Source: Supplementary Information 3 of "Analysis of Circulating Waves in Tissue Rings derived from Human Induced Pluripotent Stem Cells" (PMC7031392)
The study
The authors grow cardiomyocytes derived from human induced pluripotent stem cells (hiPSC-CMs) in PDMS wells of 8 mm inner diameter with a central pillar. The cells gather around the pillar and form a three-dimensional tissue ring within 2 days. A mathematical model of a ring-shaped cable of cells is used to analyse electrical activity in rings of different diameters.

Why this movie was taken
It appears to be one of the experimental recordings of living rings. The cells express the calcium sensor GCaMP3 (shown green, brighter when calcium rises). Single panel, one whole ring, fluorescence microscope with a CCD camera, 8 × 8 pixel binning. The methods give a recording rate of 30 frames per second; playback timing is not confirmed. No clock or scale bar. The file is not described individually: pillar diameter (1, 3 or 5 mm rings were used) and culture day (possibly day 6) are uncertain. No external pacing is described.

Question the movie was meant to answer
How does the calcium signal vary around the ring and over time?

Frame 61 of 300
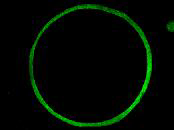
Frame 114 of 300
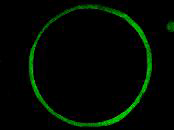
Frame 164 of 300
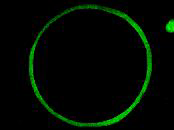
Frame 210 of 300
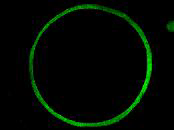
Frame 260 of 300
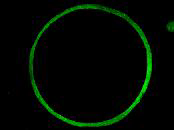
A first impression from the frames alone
An isolated cluster fires once, out of step, while the ring beats about 30 times. The kymograph shows one abrupt cluster transient starting near frame 161, roughly midway between two crests in the adjacent ring tissue. Many other crests pass without exciting the cluster, and its discharge does not visibly shift the ring's waves. The cells are therefore excitable and apparently uncoupled from the ring. If they are the same cardiomyocytes, they act as an unplanned control in the same dish: intrinsic automaticity is slow, and circulation sets the ring's fast rate. The cluster is cut off by the field edge and its origin is unknown.

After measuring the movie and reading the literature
Stray heart-cell clump beats slowly beside fast ring
In one movie, a stray clump, probably of the same heart cells, flashed with calcium once while waves circling a nearby ring made the ring beat 30 times; the same group had already measured that such tissue beats slowly without circulating waves and fast with them.

Tests that would settle this cannot be run on the file: staining the clump, recording it for minutes, or cutting the ring. What follows rests on one clump with one complete discharge, in one of three movies.

The event is real. A round clump at the right edge sits at a steady 64 grey levels, lights up at frame 161, peaks at 167 and fades with a cardiac-looking decay. Meanwhile the ring passes 30 crests, driven by three clockwise waves with a period of 9.97 frames, about 3 Hz at the stated camera rate.

The clump is also fading when the movie opens: it loses 25% by frames 41-50 while ring sectors lose 0.2-6%. This looks like the tail of an earlier discharge, 181-190 frames before the visible one, which would give about one beat in six seconds. Against this, the opening fade is slower than the later decay, so I hold the earlier beat at about 75% and its exact timing loosely.

The two tissues show no clear influence on each other. The clump has no signal at the ring's frequency above 1-2% of baseline. The whole ring's phase does not step when the clump fires, although an injected quarter-frame delay is easily found. By sector, 3 of 24 reach nominal significance, but by at most 0.045 frame and not facing the clump. The gap is near black, though black clipping could hide a thin bridge.

The likeliest explanation is ordinary: cardiomyocytes outside the ring beat slowly by themselves, while circulating waves drive the ring. Identity, automaticity and origin are inferred. An 18:1 or 19:1 block cannot be excluded on timing, and "midway between crests" carries no weight with one event.

The principle is already in print. The source says the spontaneous interval is longer than the wave-imposed one. The companion paper measured 0.21 ± 0.10 Hz in rings without waves, against 2.40 and 3.30 Hz with one or two, and a later paper found 32 against 220 beats per minute in monolayers. The source's simulated control cell cycles in about 0.7 s, much faster than this clump, but the companion's 0.21 Hz already shows that gap.

All seven figures, the equations supplement and both other movies were opened. None shows the clump; Fig 2a, the only experimental panel, shows the three clockwise waves without it. What remains new is an unreplicated anecdote.

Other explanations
(1) Weak bridge with about 18:1 or 19:1 block. For: 181-190 frames is 18.2-19.1 ring periods, with error too large to exclude a whole multiple; black clipping. Against: no subthreshold ring-frequency signal, dark gap, implausible ratio. ~4%.
(2) Non-cardiomyocyte or non-action-potential calcium event. For: no stain; one complete event. Against: rise in about 4 frames across the clump with a cardiac-like decay; the seeded cells are iPSC-cardiomyocytes. ~5%.
(3) Optical or encoding artefact. Against: confined to the clump, smooth, no repeated frames. <1%.
(4) The clump is part of a larger tissue outside the field, driven by something unseen. Not tested. ~5%.
Sub-claim rival: the opening fall is bleaching or photo-response special to the clump, not a beat's tail. For: slower than the later decay. Against: ring sectors fall only 0.2-6%. ~25%.

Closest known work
PMC7070090 (opened, text passages; same group, same platform) is nearest: day-6 rings at 0.21 ± 0.10 Hz (0 waves, n = 8), 2.40 (1 wave, n = 12), 3.30 Hz (2 waves, n = 10), as listed in its text and Fig 1f legend. Same: slow automaticity, fast wave-driven rate. Differs: whole rings with n, not a clump beside a running ring. PMC10850789 (opened, passages): closed-loop monolayers 220 ± 74 bpm with waves, 32.4 ± 30.1 without. PMC8178324 (opened, passages): separate cardiomyocyte clusters have their own beat intervals and change them when attached. PMC7031392 (source, opened): states the principle. Left as new: only the anecdote of both rates in one field.

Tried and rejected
Ring-frequency signal in the clump, with injected controls: none above 1-2%. Ring phase reset after the clump fires, with injected delays: none in the whole ring; by sector, 3 of 24 exceed |z|=3 but by at most 0.045 frame and not facing the clump, not taken as an effect. Smaller hidden firings in frames 41-158 and 226-300: largest 3-frame rise about 5 grey levels. Duplicate frames, clipping, bleaching. Firing clumps in the other movies: none. Whole-number ratio to the ring: undecidable. Well-wall scale check: unreliable.

